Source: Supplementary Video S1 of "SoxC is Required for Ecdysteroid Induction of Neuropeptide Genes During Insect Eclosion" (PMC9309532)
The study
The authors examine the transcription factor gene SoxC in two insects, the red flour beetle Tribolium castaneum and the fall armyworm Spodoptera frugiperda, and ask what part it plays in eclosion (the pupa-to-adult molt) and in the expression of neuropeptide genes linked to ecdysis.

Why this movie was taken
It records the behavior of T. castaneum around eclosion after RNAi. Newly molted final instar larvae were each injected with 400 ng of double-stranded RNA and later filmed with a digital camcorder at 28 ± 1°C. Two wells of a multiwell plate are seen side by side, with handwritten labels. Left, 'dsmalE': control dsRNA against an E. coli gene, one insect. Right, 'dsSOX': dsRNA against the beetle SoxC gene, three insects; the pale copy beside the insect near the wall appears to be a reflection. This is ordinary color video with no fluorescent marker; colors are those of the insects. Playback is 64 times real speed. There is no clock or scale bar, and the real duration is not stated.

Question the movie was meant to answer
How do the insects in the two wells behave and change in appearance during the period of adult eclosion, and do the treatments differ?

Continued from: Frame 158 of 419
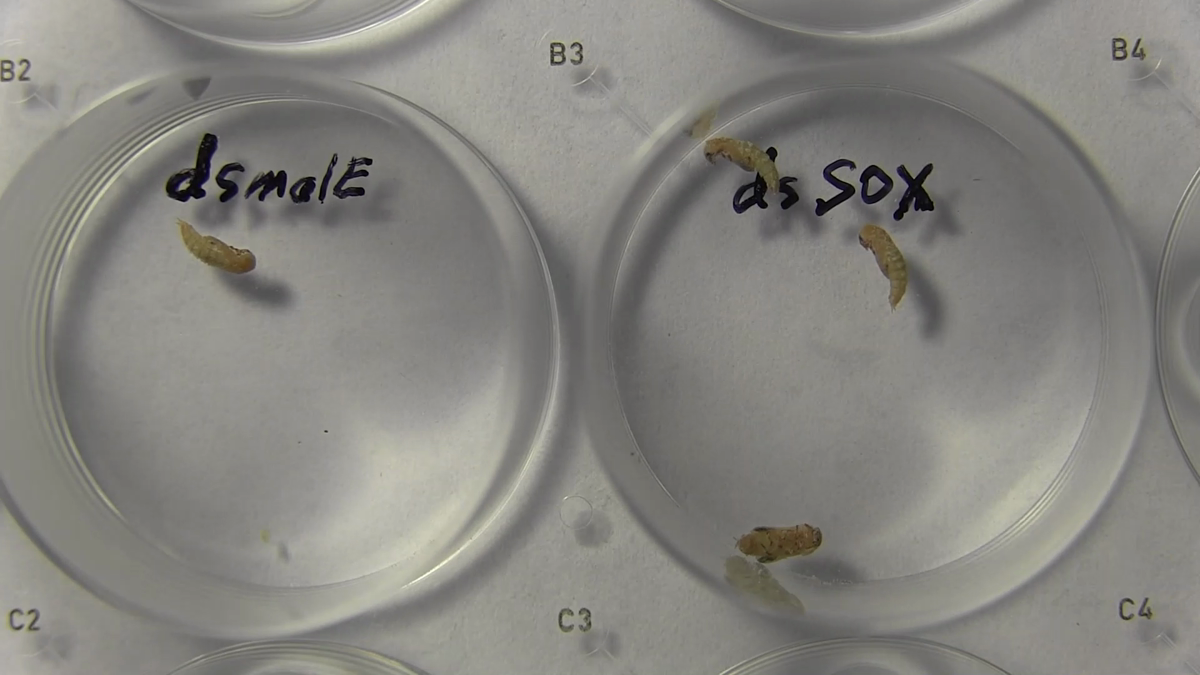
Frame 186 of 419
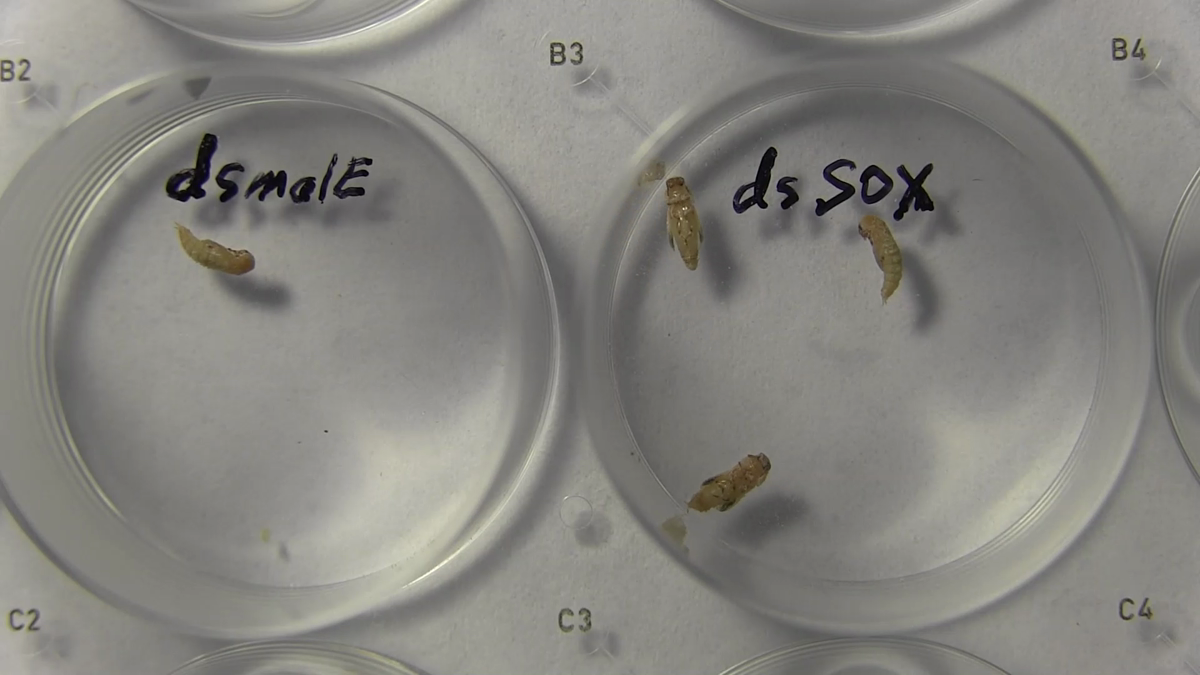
The middle dsSOX insect has gone from a single flip to repeated movement, so its motor output is rising toward that of the first active animal. It works its way along the wall in several steps, rolling from side to side, and finishes apparently belly-up with its head by the wall. In side view, dark leg parts project from its underside, and its wing tips now stand slightly away from the abdomen. Its appendages may be starting to loosen, although rolling also exposes them. Abdominal flexion probably still drives the travel. Repeated moves while its neighbours stay put make handling less likely as the cause of its earlier jump.

The first active insect swings quickly until its tail points at the wall, then pivots and edges tail-first more slowly, still on its back, with its wing tips out and no skin gathering behind it. Its legs keep shifting without freeing it.

The third dsSOX insect makes a small headward shift and the dsmalE control barely moves, so differences in activity may still reflect developmental timing.

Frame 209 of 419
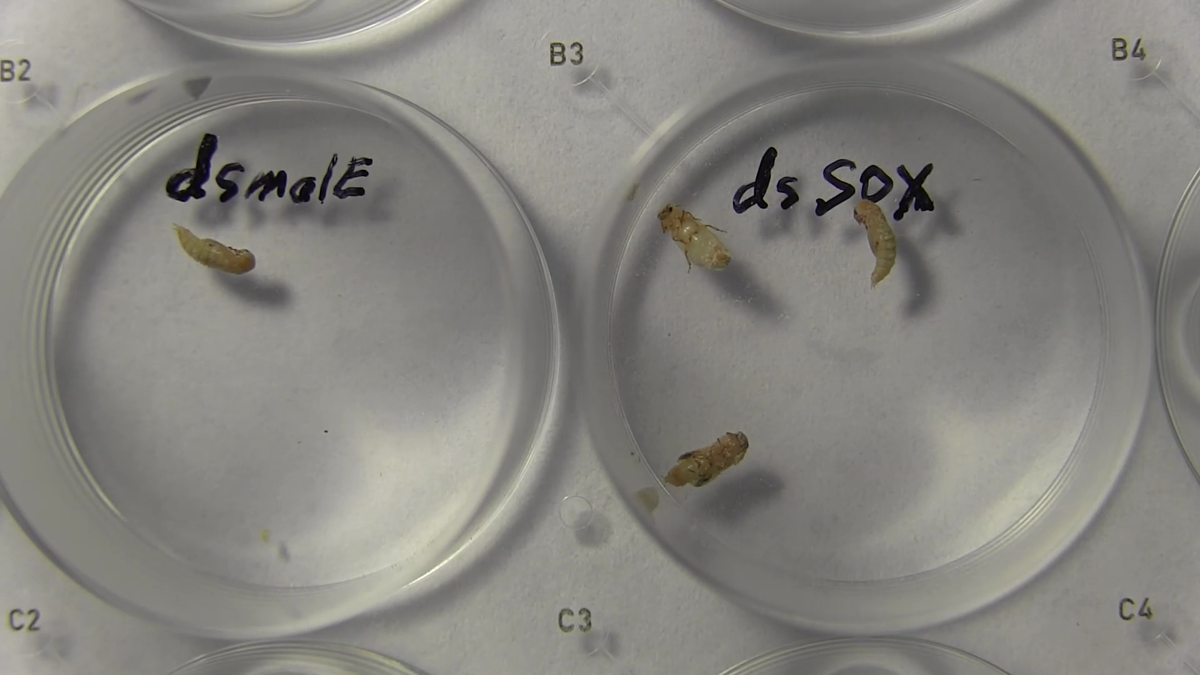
The middle dsSOX insect begins to shed: its pupal cuticle loosens over the thorax and slides backward along the body, freeing head, antennae and legs. Early in the interval a pale, wrinkled layer bunches over the thorax and then over the abdomen, while the forewing tips that stood out from the sides slip beneath it. Within a few steps the dark eyes, an antenna and the front legs stand clear, the belly becomes smooth and pale, and the wrinkled skin has gathered into a narrow sleeve at the tail. The abdomen then shortens and lengthens repeatedly, by up to about a quarter, and the freed legs splay and sweep.

Repeated abdominal flexion with backward transport of the skin fits the ecdysis motor program far better than its earlier flips did. SoxC knockdown has therefore not blocked the start of ecdysis in this animal. The abdominal strokes continue for the rest of the interval, yet the skin stays bunched at the tail and does not detach.

The first active dsSOX insect, by contrast, slides by about a third of a body length with its legs still over its belly. Early vigorous movement has not predicted who frees its legs first. The third dsSOX insect shifts slightly and the dsmalE control rests, still offering no comparison of normal shedding.

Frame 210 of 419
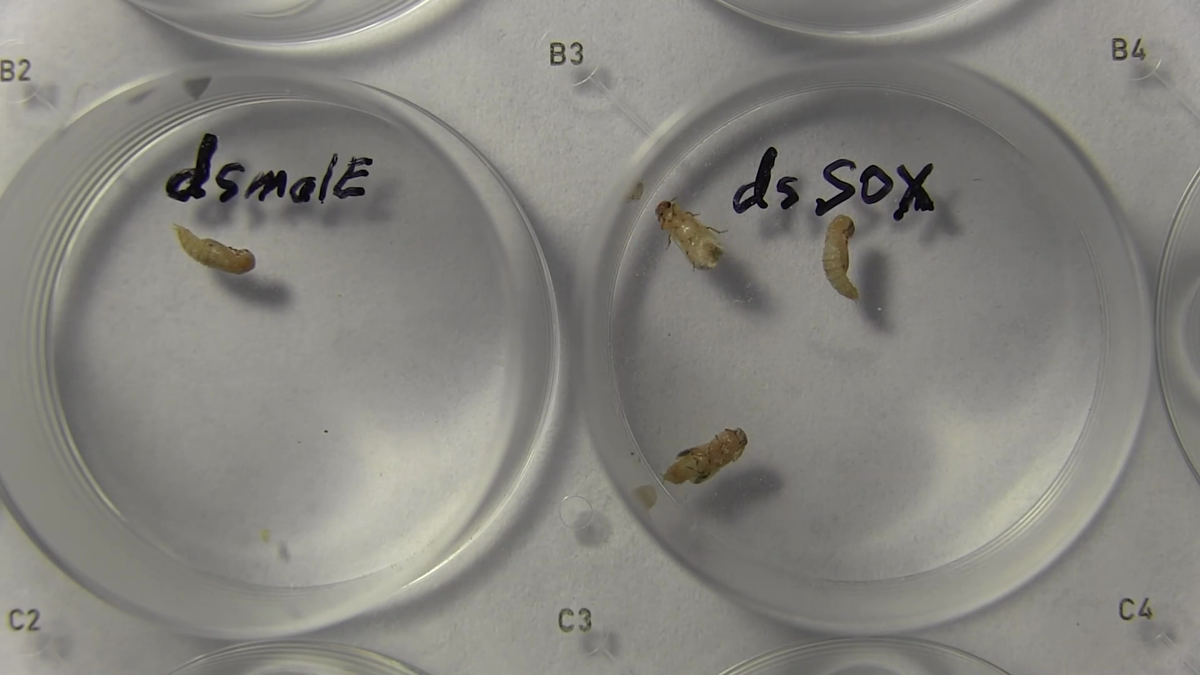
The third dsSOX insect makes its first large movement. In one step it rolls so that its head and folded appendages face the opposite side, and it shifts about half a body length toward the middle insect. Its legs are still tucked in and its tail keeps the pupal shape, so strong abdominal flexion is the likeliest drive. The middle insect also went through such a roll before its activity rose, but one roll cannot show that ecdysis is starting. The other insects stay nearly in place, which argues against a plate jolt.

The middle dsSOX insect keeps sweeping its freed legs, some of which now lie farther back. The pupal skin bunched at its tail turns toward the viewer as the abdomen shortens and bends, so it shows as a broader, pale, crumpled mass with a darker centre. The abdomen is still working against the skin, but nothing has detached.

The first active dsSOX insect barely shifts and the dsmalE control rests.

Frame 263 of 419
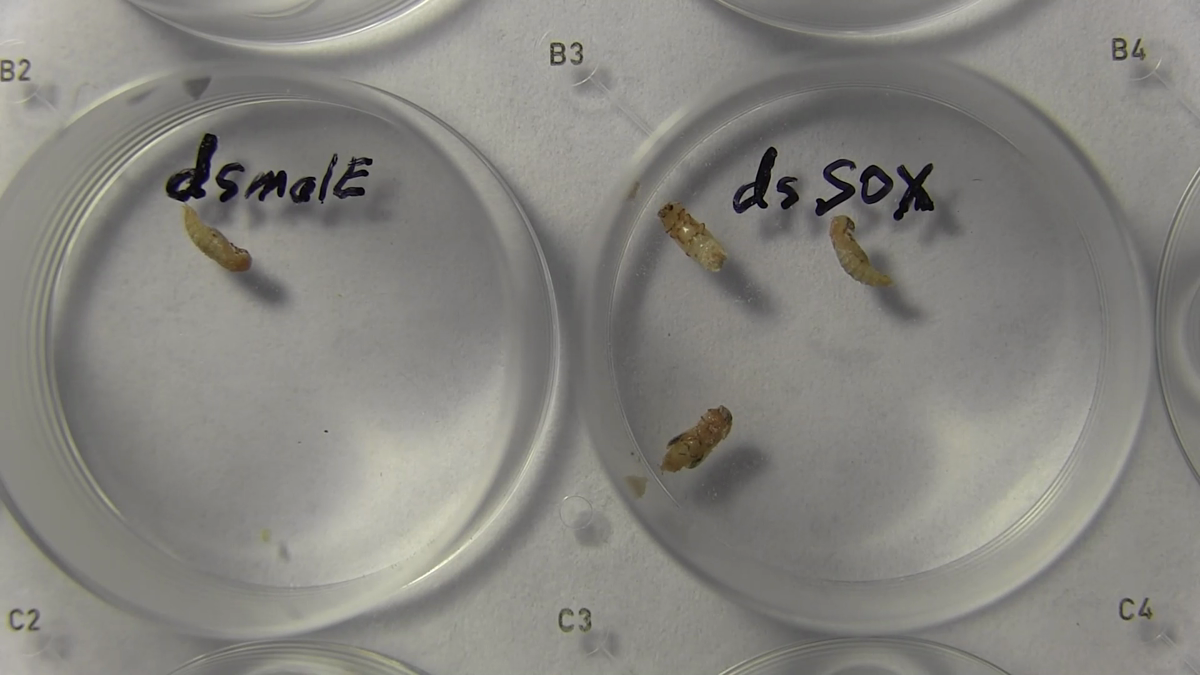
The middle dsSOX insect extends and then withdraws its hindwings, normally a post-shedding step, while old skin is still attached. A translucent membrane slides out beyond its abdominal tip on one side at the start of the interval and on the other a few steps later; both shorten and are out of sight by about midway. Its splayed legs then draw in. Hemolymph pressure probably drove the extension, which in other insects depends on bursicon, and muscles and elastic hinges probably folded the wings. The clear wing membranes emerge beside the crumpled mass at the tail, which stays in place after they are gone, so that mass is bunched pupal cuticle rather than wing. SoxC dsRNA did not prevent wing release here, perhaps because knockdown was incomplete, but the skin has not come off.

The first active dsSOX insect browns further, probably by cuticle tanning, while its legs stay against its belly and its wing tips jut out. It pivots without freeing itself, so tanning appears to proceed without visible shedding.

The third dsSOX insect swings its abdomen late, and the dsmalE control makes only small pivots, both still pupal in form.

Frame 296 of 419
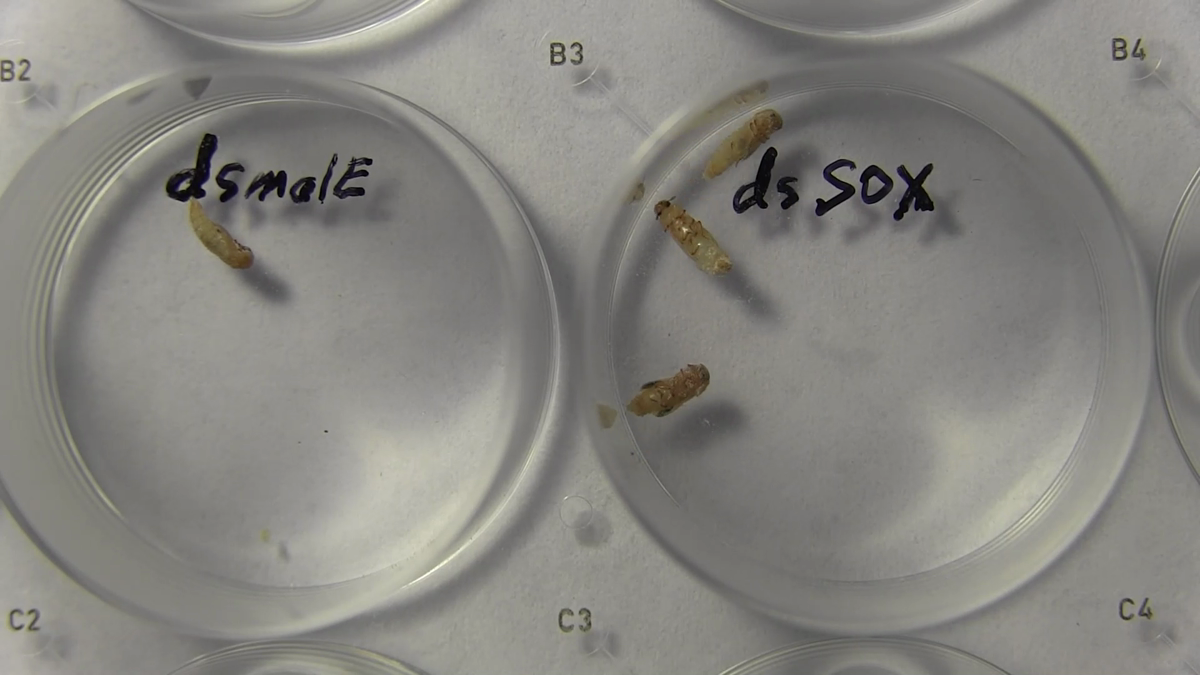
The third dsSOX insect switches abruptly from rest to vigorous movement, as its two wellmates did earlier. It holds its curved pupal posture for half the interval, then swings and rolls, ends up against or across the middle insect, and finishes at the wall about two body lengths from its start. In side view dark appendages hang slightly away from its head and chest, as they did in the first insect, but they do not look free enough to walk on, so strong abdominal flexion is the likeliest drive. All three dsSOX animals have now gone through such a burst, which probably marks the approach of ecdysis, but no cuticle has visibly split in this one.

The middle dsSOX insect stays on its back, moving its freed legs, with probable antennae standing out from its head. Its abdomen again alternates between a shorter, blunt form and a longer one. When it lengthens, most of the belly is smooth and adult, but crumpled skin still ends in a narrow sleeve around the tail tip, so the final part of shedding remains unfinished.

The first active insect still pivots and edges along the wall, browned, legs against its belly. The dsmalE control barely moves.

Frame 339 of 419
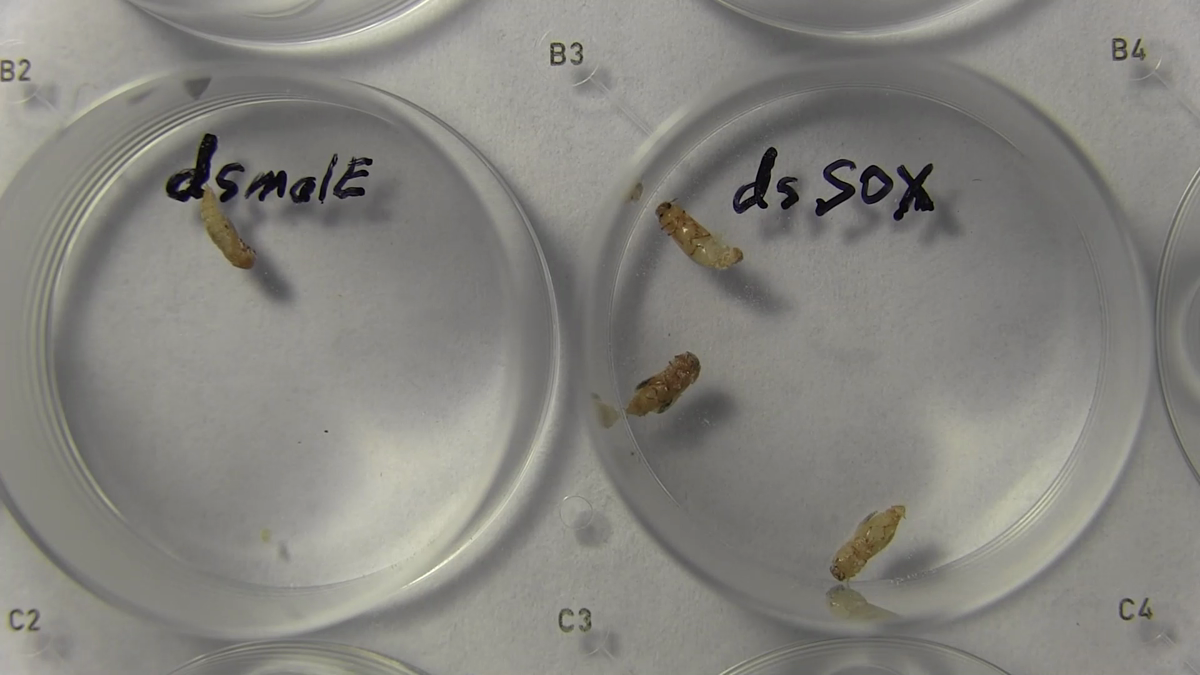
The third dsSOX insect now repeats the first one's course: a vigorous crossing, then a stall on its back. It leaves the wall, turns up beside the first insect in mid-well, and reaches the far wall head-first, at least four body lengths in all. There it nearly stops, with only small abdominal bends. Its legs lie over its belly, a wing edge stands off its side, and its tail still carries urogomphi, so ecdysis may have begun, but shedding is incomplete. The motor drive for crossing survives SoxC dsRNA; what probably falters is detachment of the cuticle or a later motor phase.

The middle insect sweeps a freed leg and keeps flexing its abdomen, so the crumpled skin at its tail changes between a narrow sleeve and a broader, pale bunch. Wispy pale fragments now also stand off beside the abdomen, probably parts of the same skin. The strokes move this remnant without pushing it off.

The first insect remains browned and encumbered. The dsmalE control pivots slightly, still pupal, so these stalls cannot yet be compared with normal eclosion.

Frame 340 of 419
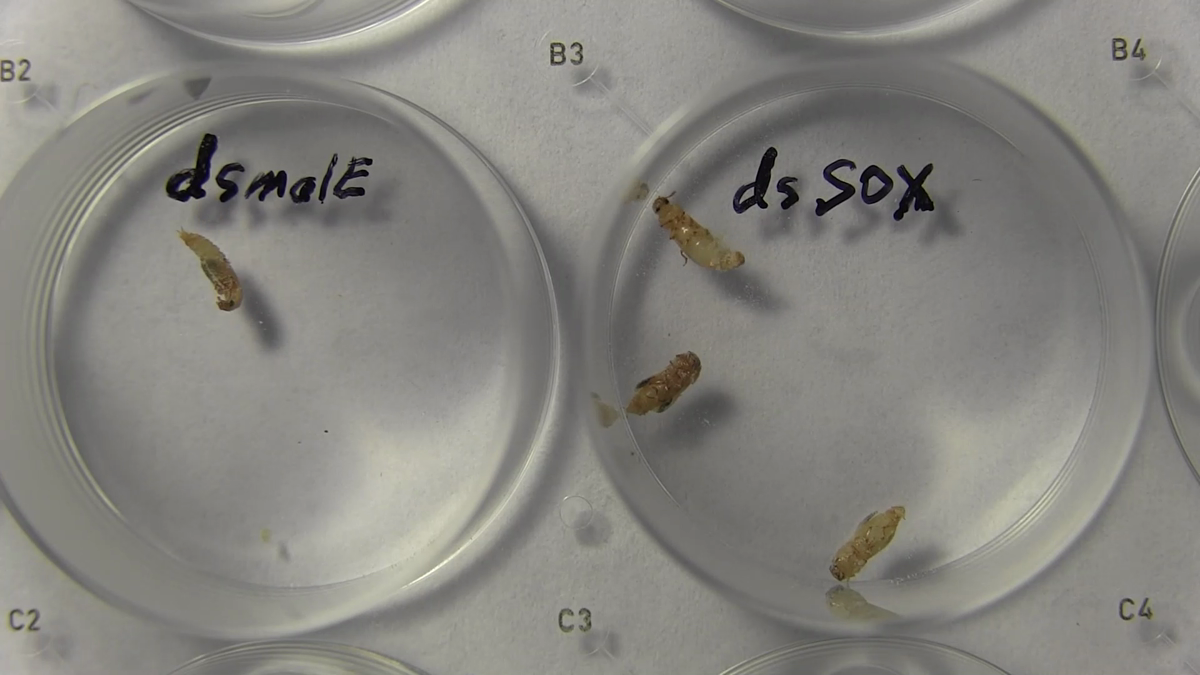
The dsmalE control makes its largest move since its early rollover. In a single step it rolls, shifts a little under half a body length headward and straightens to about a tenth longer, showing its dark eye and the browned legs and mouthparts beneath it. The appendages under the head stand slightly off the body, as they did in the dsSOX insects around their crossings, but the legs do not reach the floor, so abdominal flexion probably levers the whole pupa. The roll also exposes a greyish patch over the folded wing. In late Tribolium pupae the wings darken shortly before eclosion, so the control is probably a pharate adult near its own molt rather than a much younger pupa. Its tail still carries paired urogomphi and no cuticle has split, so one roll cannot show that ecdysis has begun.

The middle dsSOX insect extends freed legs beyond its head and flank while its body stays nearly in place, so leg motor output continues. The browned first insect and the third, stalled at the wall, do not visibly change. Their stillness argues for self-driven activity in the control, since a plate jolt should have shifted them too.

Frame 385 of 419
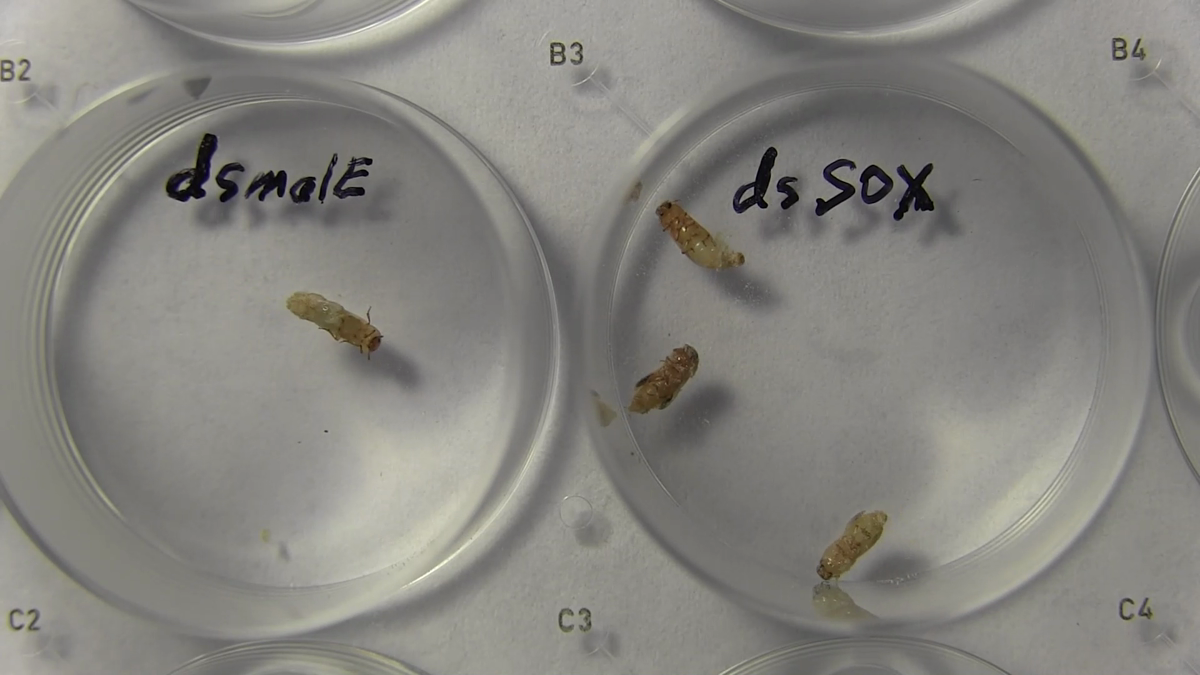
The dsmalE control has begun adult ecdysis, and it goes quickly. For most of the interval it only pivots in its pupal posture. It then turns belly-up, straightens and moves by more than a body length, and its darkened forewings lift off its sides. A few steps later a pale, wrinkled skin slides back over the abdomen, hiding the wings, and the reddish-brown head, antennae and front legs stand clear. The blunt tail end is this skin, which has not yet detached. Peptide-driven abdominal contraction and hemolymph pressure probably power the step, with the freed legs helping.

This is the first useful comparison. The middle dsSOX insect earlier went through the same order, wings lifting, skin sliding back, legs freed, at nearly the same pace, but has kept the skin at its tail ever since. The first and third lifted their wings too, then stalled with legs on the belly; the first has been stalled for so long that this now looks abnormal rather than slow. In Tribolium, ETH-receptor knockdown arrests pharate adults before ecdysis starts (PMC7736071), so these animals do not resemble a complete loss of that signal. SoxC knockdown more probably impairs a later motor phase or cuticle release, to a variable degree, although one control limits the inference.

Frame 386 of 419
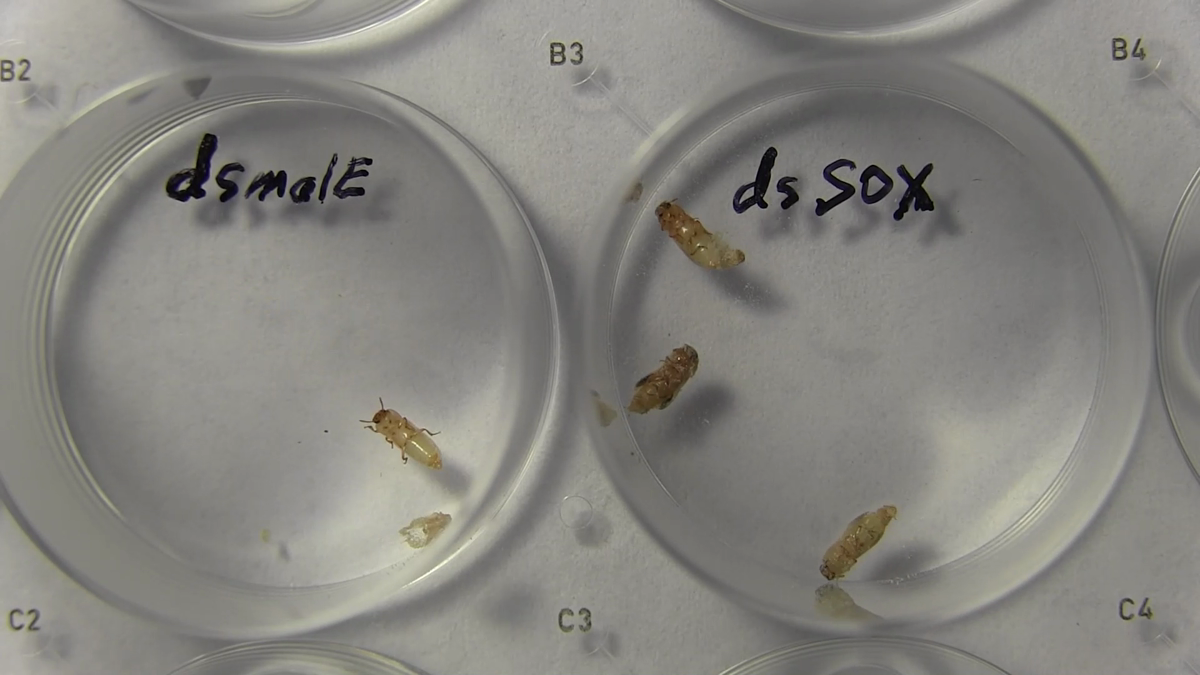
The dsmalE control has completed adult ecdysis. It lies on its back with a smooth body, antennae and legs fully spread and no urogomphi, and an empty, crumpled pupal skin lies just over a body length away. The skin rests more than two body lengths from where the beetle was working one step earlier, so the beetle probably crawled with the skin still at its tail and then pulled clear, a final push in which the freed legs would help. Its pale abdomen beside a browner head suggests that the new cuticle is still soft and tanning. The sampling is too coarse to give the speed of release, but the steady light and the unbroken postures of the other insects give no sign of a long gap in the recording.

The dsSOX insects barely change, and none has left a detached skin. The first is still browned and encumbered, the reverse of the control, which shed while still pale; the middle one still drags skin at its tail. This strengthens the case that SoxC knockdown impairs cuticle release rather than movement itself, whether through weakened peptide signalling or defective separation of the old cuticle, though there is only one control.

